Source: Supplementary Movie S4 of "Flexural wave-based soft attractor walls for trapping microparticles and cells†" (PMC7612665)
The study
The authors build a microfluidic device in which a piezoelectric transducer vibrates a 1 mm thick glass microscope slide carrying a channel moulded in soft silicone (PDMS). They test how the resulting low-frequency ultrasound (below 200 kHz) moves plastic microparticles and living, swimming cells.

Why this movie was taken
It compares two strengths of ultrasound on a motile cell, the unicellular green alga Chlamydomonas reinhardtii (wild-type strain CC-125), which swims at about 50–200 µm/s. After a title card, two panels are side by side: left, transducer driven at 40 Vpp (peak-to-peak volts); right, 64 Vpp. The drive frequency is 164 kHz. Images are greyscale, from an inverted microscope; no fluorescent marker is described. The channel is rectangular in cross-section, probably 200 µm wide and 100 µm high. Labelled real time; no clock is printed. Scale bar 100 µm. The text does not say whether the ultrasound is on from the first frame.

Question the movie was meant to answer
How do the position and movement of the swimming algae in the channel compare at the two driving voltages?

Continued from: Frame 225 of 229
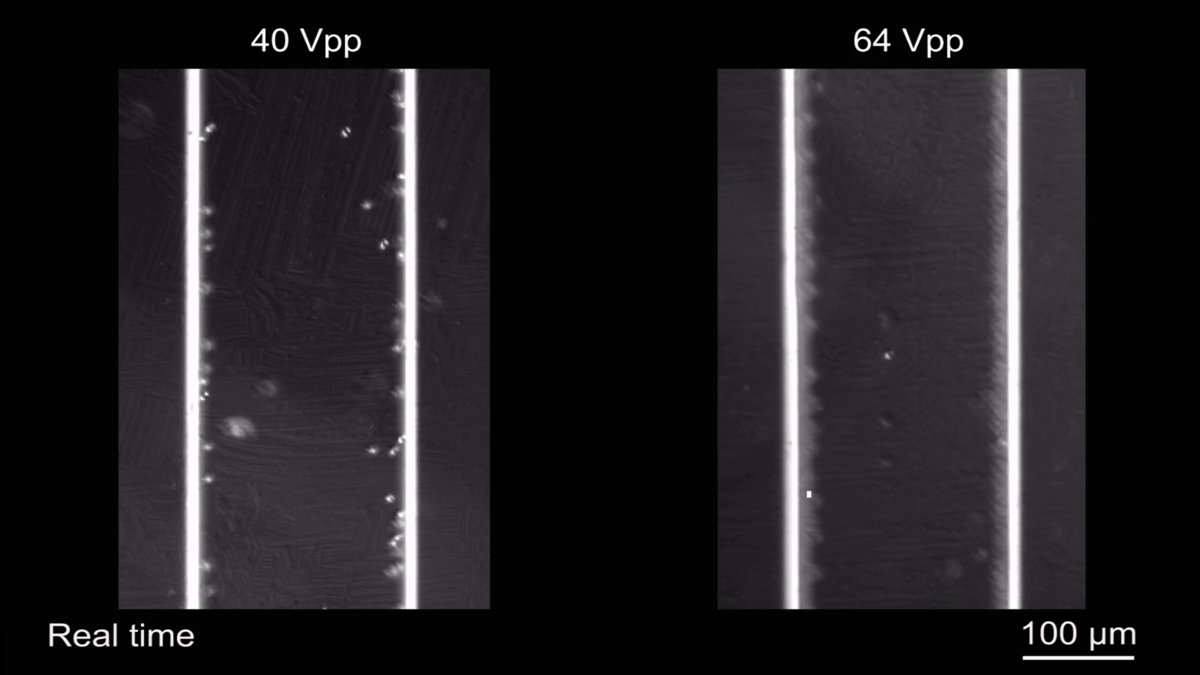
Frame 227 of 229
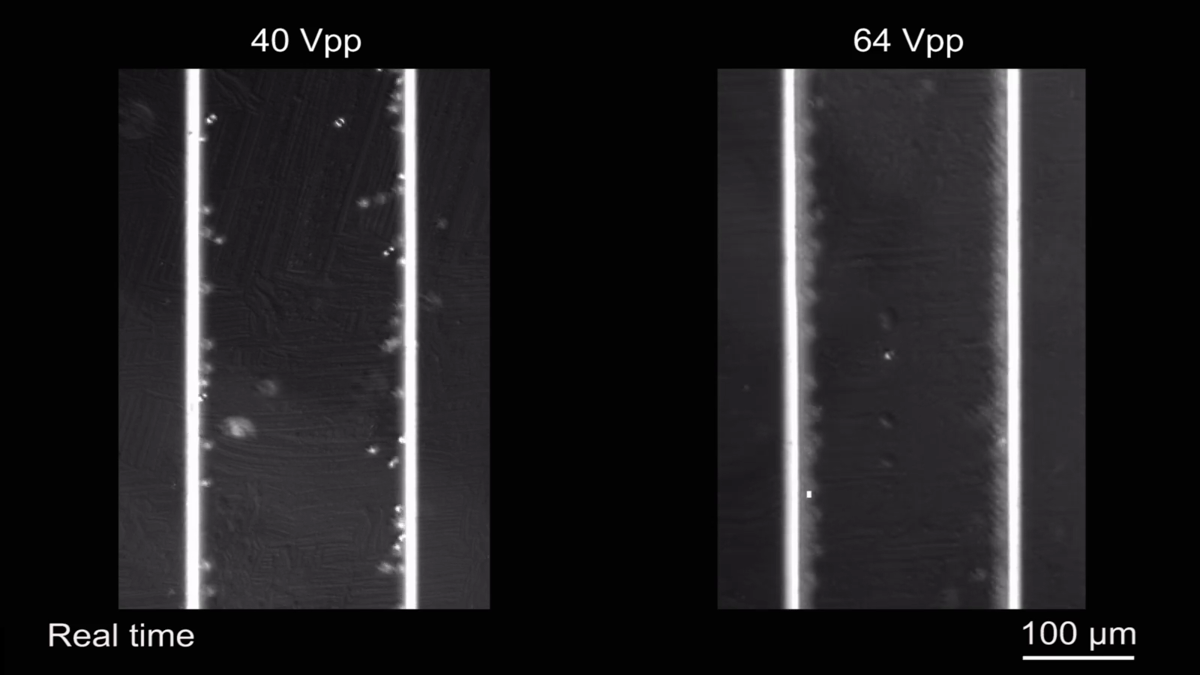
At 64 Vpp a brief common movement along the channel carries held and free algae together. Both wall layers, which had been creeping slowly and not always the same way, shift 3–7 µm in one direction; a cell at the edge of one layer moves about 12 µm, and the blurred cell about 24 µm off the other moves some 16 µm that way while keeping its distance from the wall. Its deeper companion passes out of view. Such shared displacement points to a short pulse of flow, faster away from the walls, rather than to swimming. The picture quality of this recording also changes abruptly in the same step, so skipped frames may exaggerate the jump. The layers move along the walls without coming off, as a force directed into the wall would allow.

At 40 Vpp no common shift occurs. One cell peels off from about 7 to 16 µm, and a blurred one leaves the opposite wall, reaching about 21 µm. Nearby, the returning escaper continues to about 16 µm while its former hovering neighbour creeps inward to 36 µm. Another cell rejoins that wall. Flagellar steering probably still decides these outcomes.

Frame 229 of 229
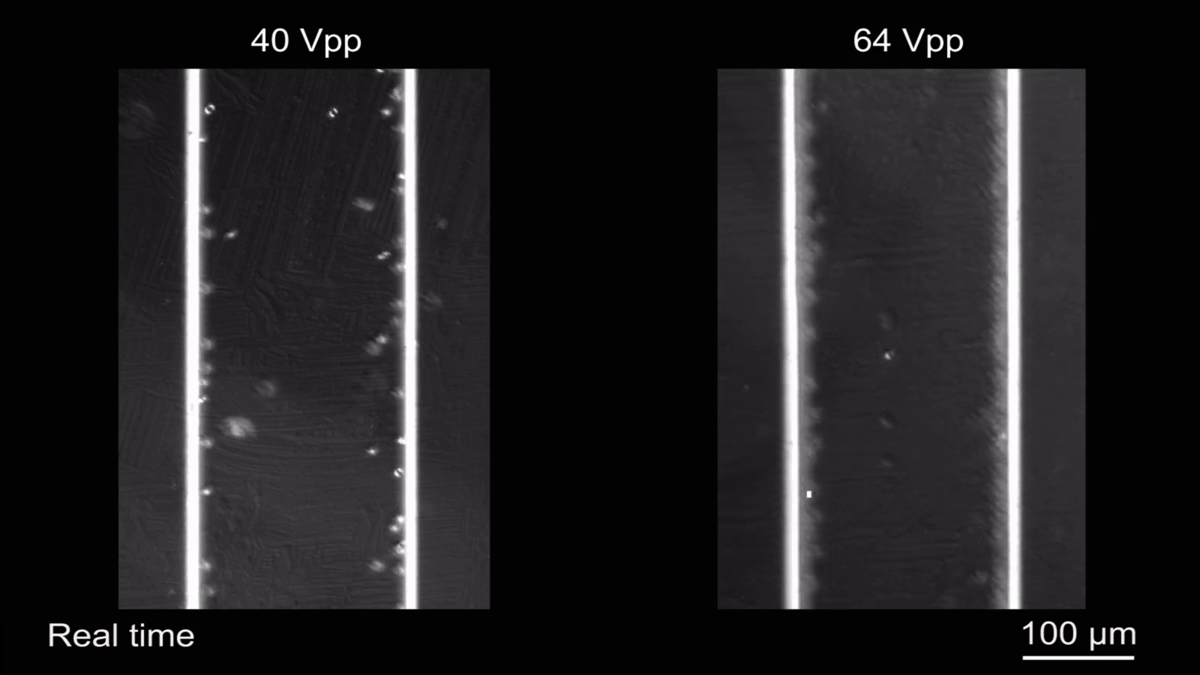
At 40 Vpp more algae leave the walls than join them in these last frames, so the weaker field biases swimmers without locking them in place. The cell that had peeled off one wall continues from about 16 to 27 µm at a steady 5 µm per frame. On the opposite side two neighbours pull away together to roughly 20 and 27 µm, the blurred leaver reaches about 30 µm, and the returning escaper turns inward again, from about 13 to 19 µm. One cell closes on that wall, and two held at the other slide about 9 µm in opposite directions, so flagellar steering explains this better than flow. A brief weakening of the pull cannot be excluded.

At 64 Vpp both layers persist, with no clear capture or new escape. Overall, stronger drive makes capture faster and escape rarer, probably because acoustic pull exceeds thrust over a longer reach, though unequal cell density and depth remain uncontrolled.

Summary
Each Chlamydomonas cell pulls itself along with two beating flagella, while sound apparently pulls it toward the nearer sidewall. Viscous drag cancels inertia, so speed follows the momentary balance between thrust and pull. No clock is printed, so times are frame numbers.

From the first views (frames 150–161), cells already lined both walls: singly or in small groups at 40 Vpp, in a nearly continuous layer at 64 Vpp. We therefore see a maintained balance, not the start of trapping. At 64 Vpp, algae were captured in lengthening steps (frames 155–171, 180–184, 203–217), up to about 25 µm per frame. Cells kept leaving the layers, but the eight excursions that could be followed from start to finish all ended at the wall they began from, after about 10–28 frames and 34–80 µm out. At 40 Vpp, captures were gentler, cells left and rejoined the walls throughout, and some crossed the channel. Neighbours moving in opposite directions showed that flagella still worked, and heading probably decided many outcomes.

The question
Largely answered for position and movement. At 40 Vpp, algae sit sparsely along the walls while roughly 5–10 swim through the interior. At 64 Vpp most visible cells lie in the wall layers, with only a few free swimmers at a time and at times none clearly moving (220). Free cells at 40 Vpp moved about 3 µm per frame and at most about 9. In the study's companion recording with sound off, swimmers made about 4, rarely over 7, so speeds at 40 Vpp need little beyond swimming. Returns at 64 Vpp, mostly 12–25 µm per frame at their fastest, need an added force. Stronger drive therefore goes with tighter but incomplete trapping. The cause is less certain: this movie has no sound-off period, each voltage appears once, and cell number, focal depth and exposure time may differ. In the companion 64 Vpp recording, cells spread through the channel once sound stopped, which supports sound as the cause of the layers. The blurred layers prevent counting. A common lengthwise shift at 64 Vpp (225–227) coincides with an abrupt change in the recording and should not be read as swimming.

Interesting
Escape at 64 Vpp looks like a loop. The same cell leaves blurred, slows, sharpens, then returns faster than it left (for example 152–171, 178–206, 186–209). Trapped cells also go out of focus in the companion recordings, so the layer probably lies at another depth than the focal plane, and blur alone does not show weaker pull. Pull may vary with depth, or acoustic streaming may circulate outward at one depth and back at another. Confidence is high for the loops, low for the cause. Three-dimensional tracking of swimmers, immobilised cells and passive beads would separate these.

Held cells slid independently along the walls at 40 Vpp, sometimes in opposite directions (200, 225, 229), while others stayed parked. At 64 Vpp the layer instead crept slowly, neighbours together. Trapping may restrict movement away from the wall while leaving flagella beating, with stronger pull or crowding blocking sliding. I am fairly confident the 40 Vpp cells swim; high-speed imaging of flagella at matched cell density, with paralysed mutants as controls, would test this.

Some cells hovered tens of micrometres from a wall before capture (171–179 and 199–207 at 64 Vpp) or turned back after escaping (209–220 and 221–225 at 40 Vpp). Thrust may briefly balance pull, with outcome set by heading; sound might also turn cells. Confidence is moderate for the balance, low for turning. Tracking body orientation with sound on and off would help.

